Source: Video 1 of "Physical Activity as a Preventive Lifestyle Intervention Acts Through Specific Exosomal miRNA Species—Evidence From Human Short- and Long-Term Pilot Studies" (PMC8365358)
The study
The authors isolate exosome-enriched preparations from human blood serum with a precipitation reagent, and compare their microRNA content between young sedentary adults, the same adults after half a year of training, and long-trained seniors.

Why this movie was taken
It belongs to the characterization of the preparations, before the microRNA work. Vesicles in suspension were labelled with fluorescent antibodies to a surface protein, either CD63 (FITC) or CD81 (PE/Cy7), and filmed on a NanoSight NS300 nanoparticle tracking instrument, with samples injected by syringe pump. Each sample was filmed first in fluorescence mode (labelled particles only), then in light scatter mode (all detectable particles). The file has no descriptive caption, so which antibody and which mode it shows is unsure. Single greyscale panel, 640 by 480 pixels, 240 frames; no clock or scale bar is visible in the frames seen. The methods state 60-s recordings, but the time span of this file is not given.

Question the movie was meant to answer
What particles can be detected in the labelled preparation, and how do they appear and move?

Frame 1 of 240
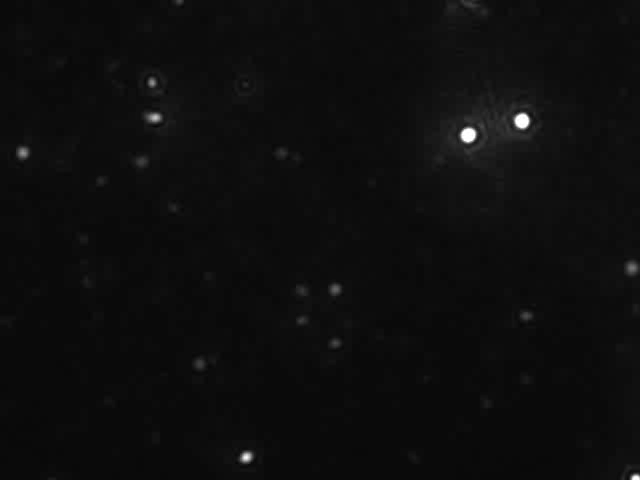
These particles come from serum and probably include exosomes, small membrane vesicles that cells release into blood when multivesicular bodies fuse with the plasma membrane. Exosomes typically carry the tetraspanins CD63 and CD81 in their membranes and enclose cargo such as microRNA, the molecules the study later compares between training states. Precipitation reagents also bring down lipoproteins and protein aggregates, so the antibody label is meant to pick out vesicles bearing one tetraspanin. Once isolated, the vesicles are not propelled: water molecules jostle them, small ones diffusing faster than large ones, while the syringe pump carries them all along. Tracking that jitter, after subtracting the flow, gives hydrodynamic size.

At the start, the suspension is dilute and mostly dispersed, with a few dozen separate particles, many barely above background. Their brightness varies widely. If this is scattered light, the two saturated, ringed particles are probably much larger vesicles or aggregates, because scattering climbs steeply with size; if fluorescence, they may carry more bound antibody or be antibody clumps. An elongated spot may be two neighbouring particles or one that moved during exposure. Spot width reflects optics and focus, not vesicle diameter. One frame cannot show motion, the mode or which particles are exosomes.

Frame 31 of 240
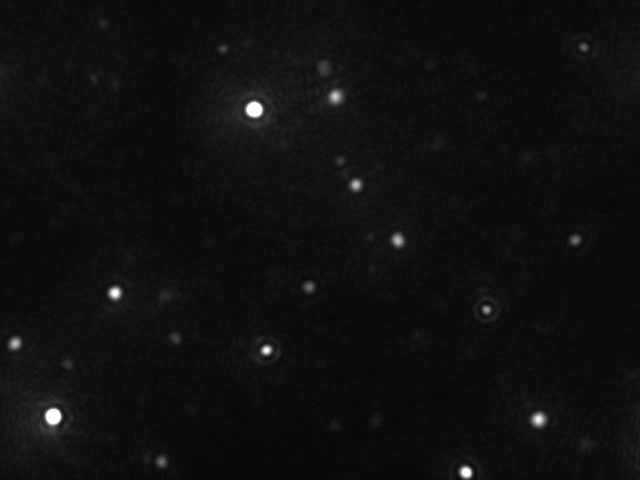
The suspended particles are being carried along together by the pump while each wanders on its own. Nearly all shift in the same direction, and the bright pair crosses about a third of the field. The gap between the pair widens, narrows and widens again, so they are neither bound together nor fusing; independent Brownian kicks probably account for it.

Fine interference fringes appear between the two particles. Separate fluorescent emitters would not interfere this way, so this is probably light scatter mode, making the earlier fluorescence explanation less likely. The particles may therefore include lipoproteins and protein aggregates as well as exosomes, with or without tetraspanin label.

By the end, one member of the pair has dimmed sharply, while a faint particle near the opposite edge has become saturated. Both probably moved in depth through the laser sheet and focal plane rather than changing size, so brightness alone is a weaker guide to size than my first note implied.

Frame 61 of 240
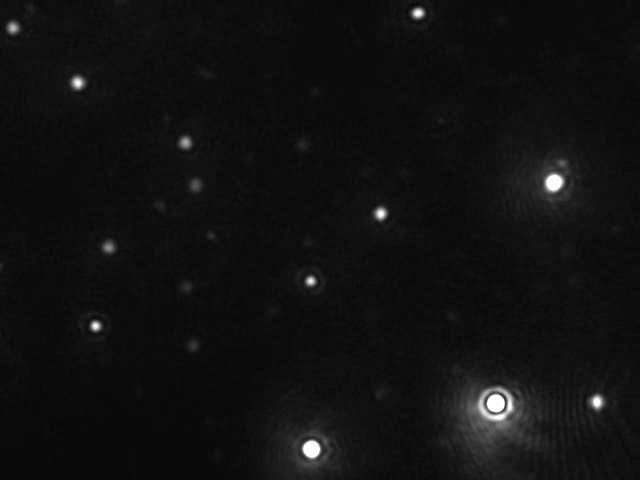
The pump keeps replacing the suspension in view: particles leave on the downstream side while two very bright ones enter from upstream. A third very bright one is not new. It was already skirting the lower border, almost vanishes within a few frames, becomes saturated again and then moves into full view, so a single scatterer can drop out of sight and return. Most particles cross roughly a quarter to a third of the field, and Brownian collisions blur this shared drift. Two moderately bright neighbours advance unevenly and end visibly closer together, whereas the brightest newcomer moves in more nearly equal steps. That fits a large, slowly diffusing body, perhaps an aggregate or large vesicle, though one short track cannot size it.

The bright pair never fuses. Its dim member fades from view while still separate, and the other loses its saturation and halo near the downstream side. Both have probably drifted out of the best-lit, focused depth; nothing shows vesicles breaking up.

New fringes between the brightest arrival and a neighbour strengthen the case for scatter mode. These particles therefore cannot be assigned as CD63- or CD81-bearing exosomes.

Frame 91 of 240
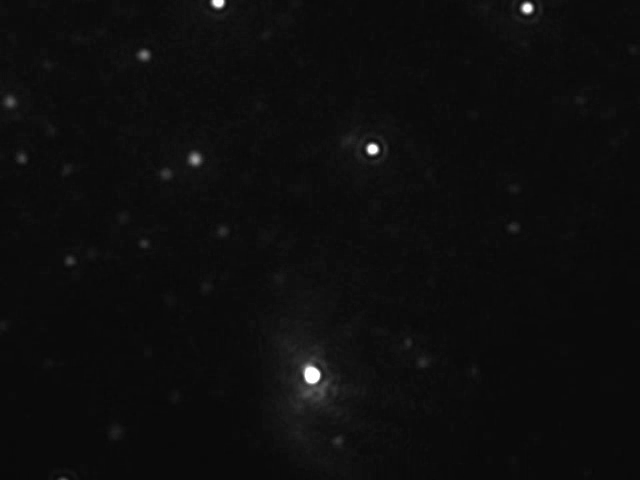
The largest-looking particles are probably showing the tracker different faces or depths as they drift, not changing size. The brightest body loses its rings and halo, falls to a faint spot, then appears to return as a saturated particle on the same path, still advancing steadily. A faint companion passes close by at its dimmest, so its identity is likely rather than certain. A second bright arrival and one near the field's edge also fade and recover, while another stays saturated and then drops abruptly. This staggered timing argues against changing laser power.

My earlier explanation of fading, movement out of the lit, focused depth, remains possible, but I gave too little weight to tumbling: an irregular aggregate scatters differently as it rotates, whereas a round vesicle hardly would. The lopsided final halo fits an aggregate, though interference from neighbours could produce it too.

The pump carries the particles a little over a quarter of the field. No merging or break-up is evident.

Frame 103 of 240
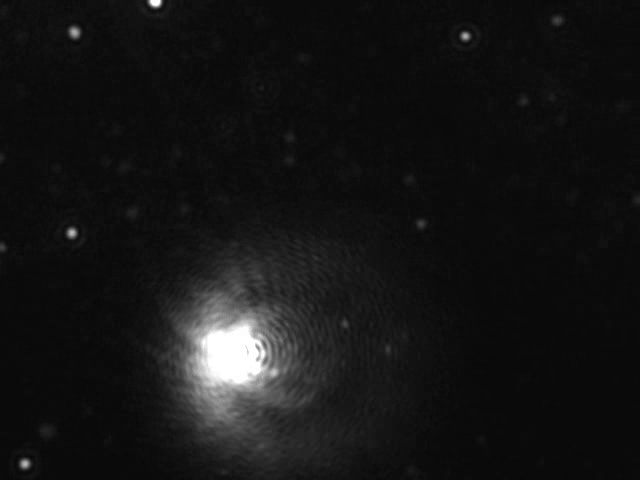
The largest-looking body is probably an irregular serum aggregate, or a cluster of vesicles, tumbling as the pump carries it along. It advances steadily by about an eighth of the field, dims early, brightens again, then flares suddenly into a broad, lopsided glare. Nothing swells this fast without a cause, so the flare more likely means a strongly scattering face has turned toward the detector, although passage through brighter light or overlap with a second large body at another depth could also explain it. The arcs spreading upstream from it fit coherent scattered light, further supporting scatter mode.

Other particles keep their own timing: a smaller one flashes while the large body is dimmest, fades, then partly recovers, and a ringed neighbour drops to a faint spot. That again argues against changing laser power.

No fragments are seen leaving the large body, so there is no sign of bursting. Its glare could, however, hide exosome-sized vesicles nearby from the tracker.

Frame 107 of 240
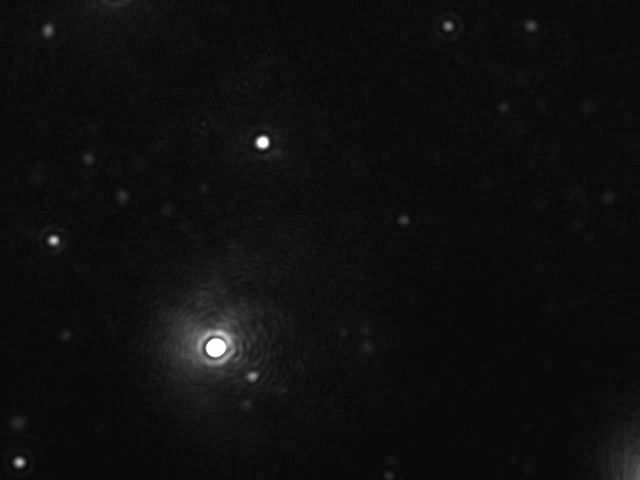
The large body's flare collapses without any sign that the body breaks up: a compact, ringed core carries on along the same path. The small particle beside it is probably not a shed fragment, because it already showed at the edge of the glare and simply becomes distinct as the light falls. This supports the earlier concern that one strong scatterer can hide smaller particles from the tracker.

Most of the glare is lost in one abrupt step, mainly from the downstream side. I favoured a turning aggregate too strongly; light from a second, out-of-focus body at another depth is at least as plausible, since saturation hides changes in the core itself.

Meanwhile a faint particle away from the body brightens to near saturation within a few frames, probably by moving into better light or focus or by tumbling. Its opposite timing again argues against a change in laser power. The pump carries the particles only a few percent of the field, in unequal steps that fit added Brownian motion, while diffuse glare appears at the upstream edge, perhaps from another large scatterer arriving.

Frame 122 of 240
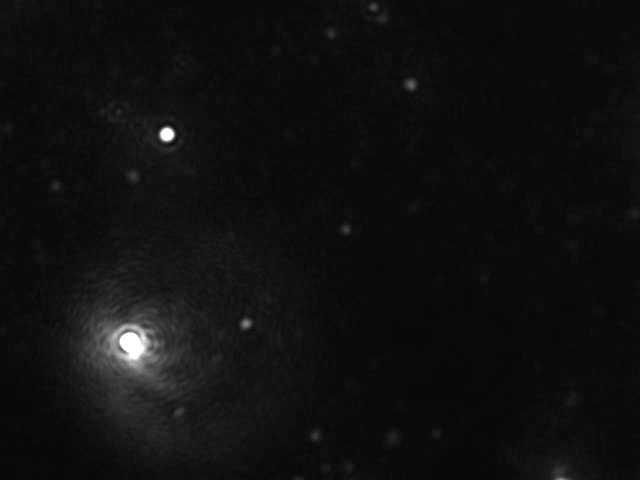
The large body now looks more like one irregular aggregate tumbling in the flow. Its saturated core changes from round to oval, round again and then oval along different axes, ending with a lobe on one side. Meanwhile its glare shrinks, flares briefly on the downstream side, then spreads unevenly around it. A smooth sphere would not do this, so my previous note gave the out-of-focus second body too much weight, although a close neighbour could still add the lobe.

The pump carries the body and the other saturated particle about an eighth to a seventh of the field, with no break-up. The small companion fades while still separate; the distinct particle now upstream is probably a different one that was already there, not a shed fragment.

The glare at the upstream edge moves inward, and part of a saturated core appears at the border, confirming another strong scatterer. Large contaminants or clusters therefore keep passing, each able to mask exosome-sized particles.

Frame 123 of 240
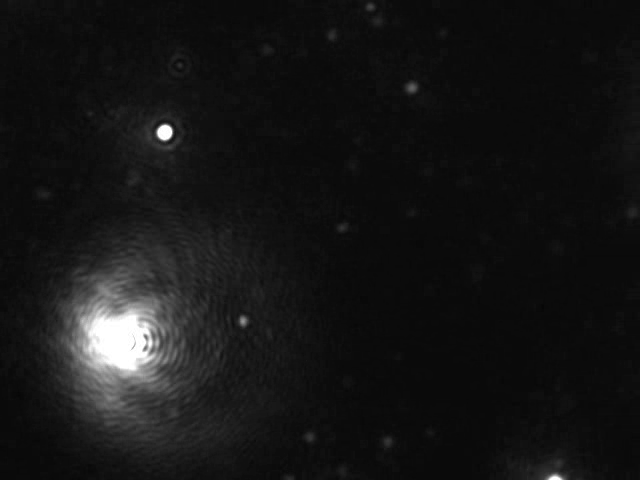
The large body flares again within a single frame, most likely because its tumbling swings a strong scattering lobe toward the detector. A body much larger than the light's wavelength scatters in narrow lobes, so even a slight turn could suffice; swelling or bursting need not be involved. The glare spreads mainly downstream, with sharp interference arcs upstream, resembling the earlier flare. A second large body at another depth would have to have travelled with this one to explain both flares, which makes it less likely, though a cluster companion remains possible. The other saturated particle hardly changes, so laser power did not jump.

The pump carries most particles only about a percent of the field, while one moderately bright particle moves slightly against that drift, as Brownian kicks allow. A faint particle beside the body can no longer be distinguished. It may be masked or out of focus, but either way the tracker could lose exosome-sized particles here. No fragments are visible, though the glare could hide them.

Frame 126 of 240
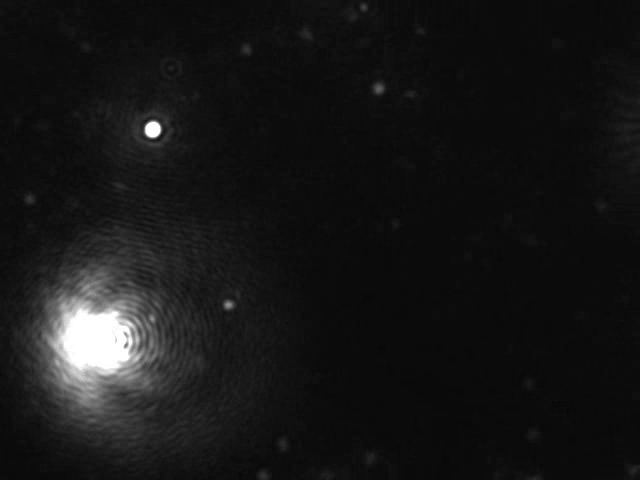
The large body keeps switching between a compact and a flaring state, so the last flare was one swing in a rapid flicker rather than a distinct event. Its glare collapses in one frame to a round, ringed core, then rebuilds over the next two, too reversible for swelling or bursting. Tumbling of a large aggregate still fits, since small turns shift its narrow scattering lobes. However, the glare again lies downstream with arcs upstream, so I read too much shape into its lopsidedness: the fixed illumination and optics probably set part of that direction.

A small particle upstream of the core reappears as the glare falls and stays faintly visible when it returns. It is probably the one lost before, which would support masking, though a depth change is possible.

The other saturated particle stays steady while both drift about 2% of the field; smaller particles move more unevenly. The scatterer at the lower border disappears, leaving view or dimming, while fringes mark another probably arriving upstream.

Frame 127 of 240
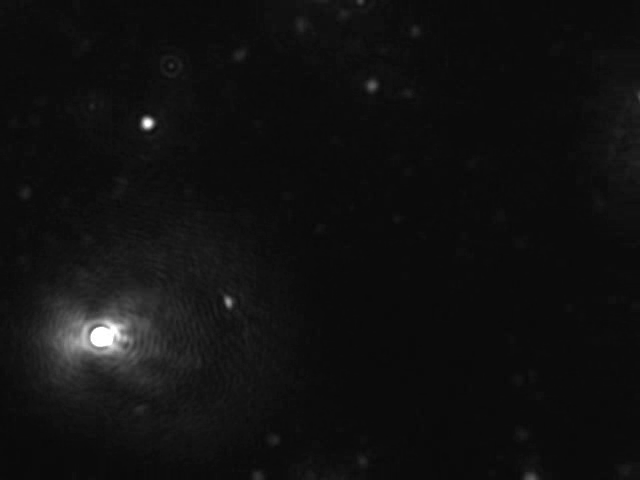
The large body drops back to its compact state in one frame, continuing the flicker; a saturated, ringed core survives, with a small lobe on its upstream side. Slight turning of an irregular aggregate still fits best, and the lobe is probably part of it or a close companion.

The other bright particle also dims and loses its rings. One shared dip could suggest falling laser power, but most smaller particles hold their brightness, so separate tumbling or depth changes are likelier.

The small particle upstream of the core is no longer distinct although the glare has fallen, so I leaned too heavily on masking there; it probably changed depth. A faint particle farther out, to one side of the body, does become visible as the glare recedes, and could have been hidden.

The pump moves most particles about 1% of the field, unevenly. A bright spot now shows at the upstream border within its diffuse glare, supporting the predicted arrival of another strong scatterer.

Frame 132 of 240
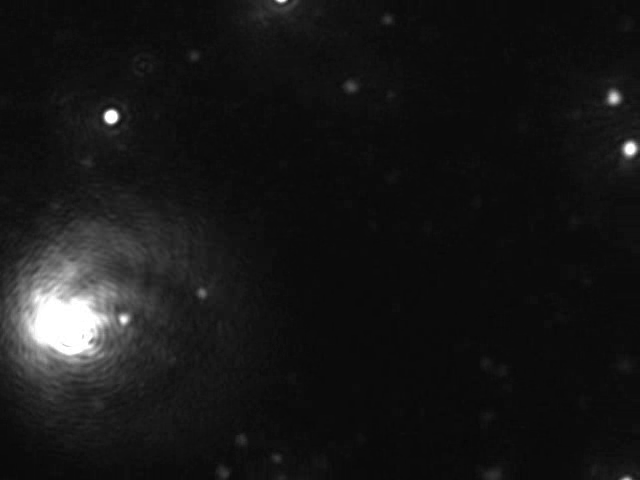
The large body is probably still tumbling, because its strong scattering lobe now swings around it. Its glare starts mainly downstream and shifts to different sides over successive frames, the core gains a saturated lobe on one flank, then in the last frame the body erupts into another broad flare. I gave the fixed optics too much weight in setting the glare's direction, since that direction clearly changes.

The small particle upstream of the core becomes distinct again before the flare and is brightest during it, so masking does not explain its disappearance. It is probably the earlier companion changing depth; a shed fragment cannot be excluded, but no break-up is visible.

The other bright particle dims for one frame to a smaller, unsaturated spot and recovers, and one at the lower border briefly saturates. Their separate timing again points to turning or depth changes.

The pump moves most particles about 3–6% of the field. The upstream glare is followed by two separate bright particles, so more than one scatterer was arriving.

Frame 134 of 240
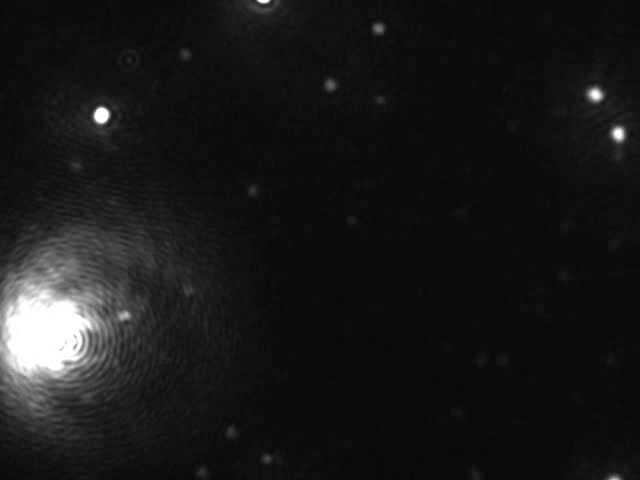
The large body keeps flickering as the pump carries it along. Its glare shrinks in one frame to an irregular core, then spreads wider in the next, with strong arcs upstream. A tumbling aggregate that swings a strong scattering lobe toward the detector still fits best, since this reversal is too quick for swelling or bursting. The strongest flares keep favouring the downstream side, so I dismissed the fixed optics too firmly last time; both probably contribute.

The small companion hardly advances while the core moves about 2% of the field, so their gap widens. It is therefore probably a free particle moving by Brownian kicks, not an attached lobe. A second particle farther upstream starts to fade even while the glare is smaller, so depth change, not just masking, is likely.

The two bright arrivals draw closer, with fringes between them, but stay separate. Some fainter particles become distinct elsewhere, probably by moving into focus. No break-up is visible.

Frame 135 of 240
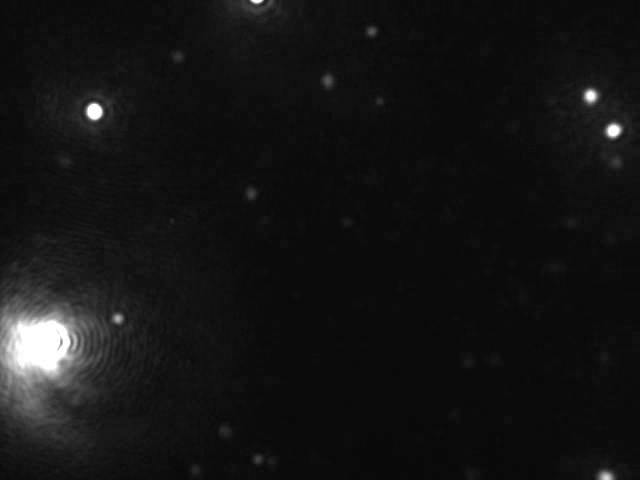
The large body is partway through another swing of its flicker: its glare contracts within one frame but does not fall back to a small core, leaving a saturated patch with a diffuse downstream fan and arcs still upstream. The slight turning of an aggregate can produce such intermediate states, so the flicker is probably graded rather than a two-state switch, as I had described it. The other bright particles stay saturated, so laser power did not drop.

The small companion looks angular within the glare and round once it recedes. Overlapping coherent light probably distorted its image, so a strong scatterer can disturb a small particle's measured position as well as hide it. It now advances about 1% of the field, nearly as far as the body. The fainter particle farther upstream disappears despite the weaker glare, supporting a depth change.

The two bright arrivals move closer without merging, while a faint neighbour becomes distinct beside one of them.

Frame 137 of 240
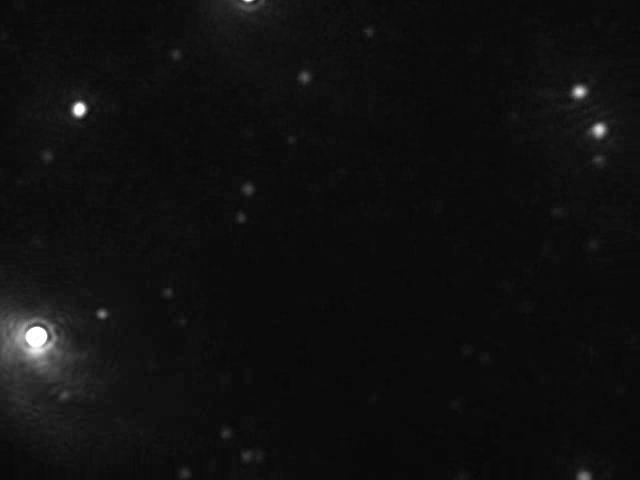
The large body finishes this swing of its flicker by turning its scattering lobe before losing it. Its glare first rotates from the downstream side to one flank, still saturating a broad patch, then collapses in the next frame to a round, ringed core. That order fits a tumbling aggregate better than swelling or bursting, and supports graded flicker. The other bright particle and the upstream pair also dim, so a small drop in laser power cannot be ruled out, although some faint particles become clearer.

The companion turns angular again as the glare spreads over it, then round as it recedes, supporting distortion by overlapping coherent light. A faint particle beside the body emerges where the glare was; it was probably hidden, though a shed fragment cannot be excluded. Another, farther upstream, appears while the glare still reaches it, so it probably changed depth.

The pair's gap widens, then narrows slightly, as independent Brownian steps allow. The body and companion drift about 2–3% of the field.

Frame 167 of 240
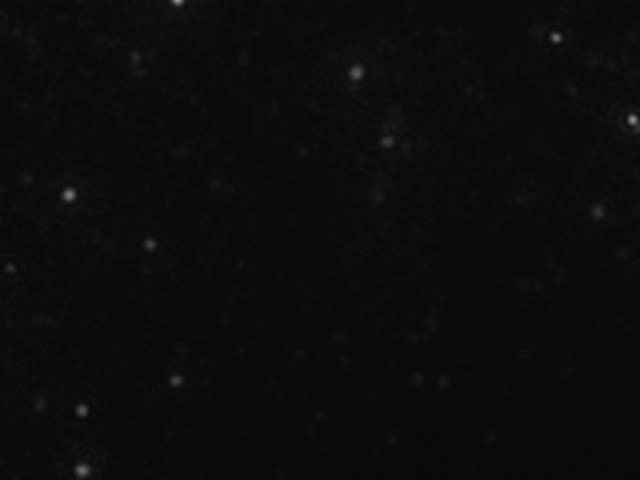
The large aggregate flares again as the pump carries it out of view downstream, apparently intact. Two frames after its compact state its glare spreads widely again, then collapses in a single frame as the saturated core reaches the border. Even with the core outside the field, concentric arcs brighten once more before they fade, so the flicker of a turning body continues to the end of its passage. With this scatterer gone, the local background darkens. The companion lags behind, is lost in the glare, reappears, brightens as the arcs weaken and only then dims near the border, so it was a free particle. A second particle farther upstream, angular within the arcs, looks round once they fade, supporting optical distortion.

The upstream pair never merges. One member saturates, becomes briefly oval, then dims; the other fades while separate. Smaller particles keep their brightness, so turning or depth change fits better than falling laser power.

The surviving member crosses about a third of the field and outpaces several neighbours late on. Faster flow at its depth, as expected in a channel, could explain this as well as Brownian kicks. The suspension now shows mostly modest scatterers, better conditions for tracking small vesicles, though their identity remains unknown.

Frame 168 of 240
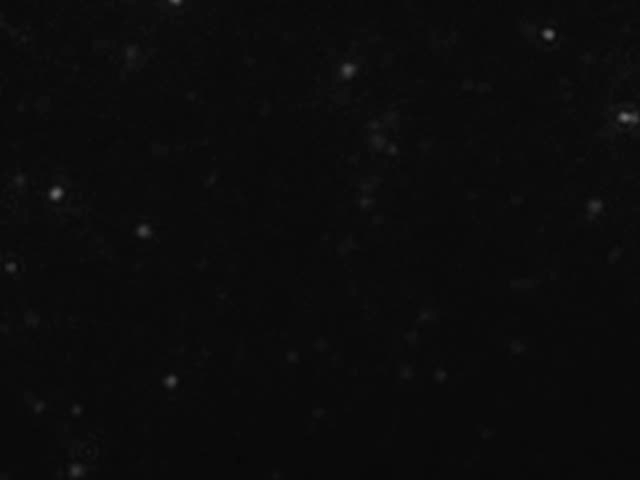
With no dominant scatterer nearby, the individual Brownian steps stand out from the pump's drift. Most particles advance about 1% of the field. One near the downstream side goes roughly twice as far, a neighbour moves farther across the flow than along it, and a faint one by the downstream border hardly moves. The pump alone would not send neighbours in such different directions, so random water collisions probably add these differences. A single step cannot size any of them.

One modest scatterer in the lower downstream region falls to a faint spot while still advancing with the flow, and another near mid-field fades into a faint cluster. Several others dim more mildly, but some neighbours nearly hold their brightness, so depth change or turning fits better than a large drop in laser power.

At the upstream border a second bright spot now touches a bright particle. It is probably a newcomer entering; one frame cannot show binding or splitting.

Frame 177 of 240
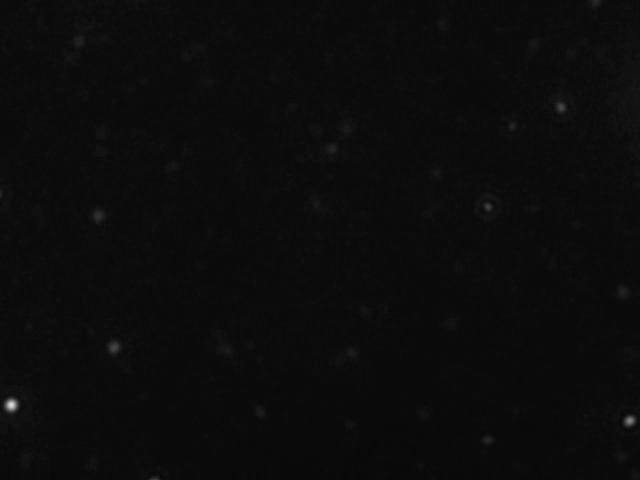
The pump keeps turning over the tracked population, while neighbours still diffuse differently. Two modest downstream scatterers both move about 8–9% of the field with the flow, but one keeps nearly to its line and leaves, while the other wanders sideways by more than half its downstream advance. That one looks oval in one frame, along its next sideways step, so motion during exposure is probably the cause.

The scatterer that had just fallen to a faint spot in the lower downstream region returns within two frames, several times brighter and haloed, and stays bright to the border. Its dimming was therefore a brief flicker, not a loss.

The touching pair at the upstream border resolves into two spots, supporting a newcomer entering. They swing from side by side to stacked across the flow and stay close, so a loosely linked cluster turning cannot be excluded, though independent particles could pass this way. The newcomer then dims; the slightly oval survivor does not establish fusion.

Elsewhere two others fade and a ringed one appears mid-path. Depth change or turning fits these opposite timings. Glare with fine fringes rises and falls at the upstream border, so another strong scatterer is probably just outside, and the easier tracking conditions may be brief.

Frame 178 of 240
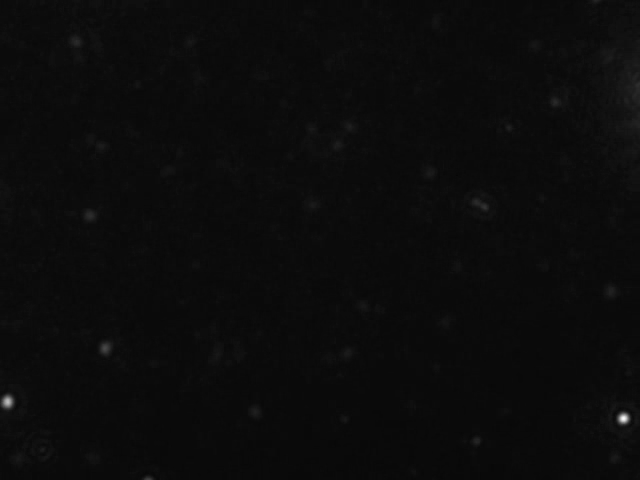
Most particles keep drifting with the pump by about 1% of the field, but the ringed one in mid-path now shows as two touching lobes within a shared ring. The lobes are both dimmer than the earlier single spot. One lies almost where that spot had been and the other about a step farther downstream, which fits one particle caught at two positions by a quick step during exposure. A close pair or irregular cluster turning to show both parts remains possible. A single frame cannot show a vesicle dividing, and such a doublet could mislead the tracker.

The saturated particle near the lower upstream border sharpens into a bright core with a dark ring, while one near the upper upstream border dims and blurs. A faint ringed particle also becomes visible near the lower downstream border. These opposite changes again fit depth change or turning better than laser power. The glare at the upstream border strengthens without a visible core, supporting another strong scatterer just outside.

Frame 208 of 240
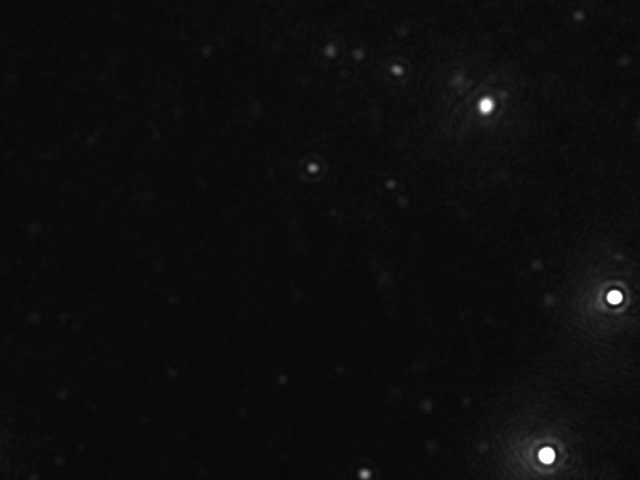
The pump now brings in the strong scatterer predicted from the border glare, and a second follows close behind. Both cross a fifth to a quarter of the field at nearly the same pace, but their gap widens, narrows and changes direction, so independent particles fit better than a rigid cluster, although a loose link remains possible. The leader flickers several times between a faint spot and saturation before it almost fades from view, while the follower stays saturated. Tumbling of an irregular aggregate, or a depth change, probably explains this, not laser power. At the flares, fringes run across the line joining them, as expected of two coherent scatterers, which supports scatter mode.

The earlier doublet shows as one ringed spot again in the very next frame, one step farther along its path, so it was most likely a single particle caught at two positions, not a dividing vesicle. It then fades, and a ringed particle that is probably the same one reappears and fades repeatedly along that path.

A particle from the lower border saturates and exits downstream, while the one near the lower upstream corner dims to a faint spot. Two new saturated, ringed bodies end the brief spell of easier tracking. One enters upstream already bright; the other drifts in as a faint spot near the lower border and saturates within one frame.

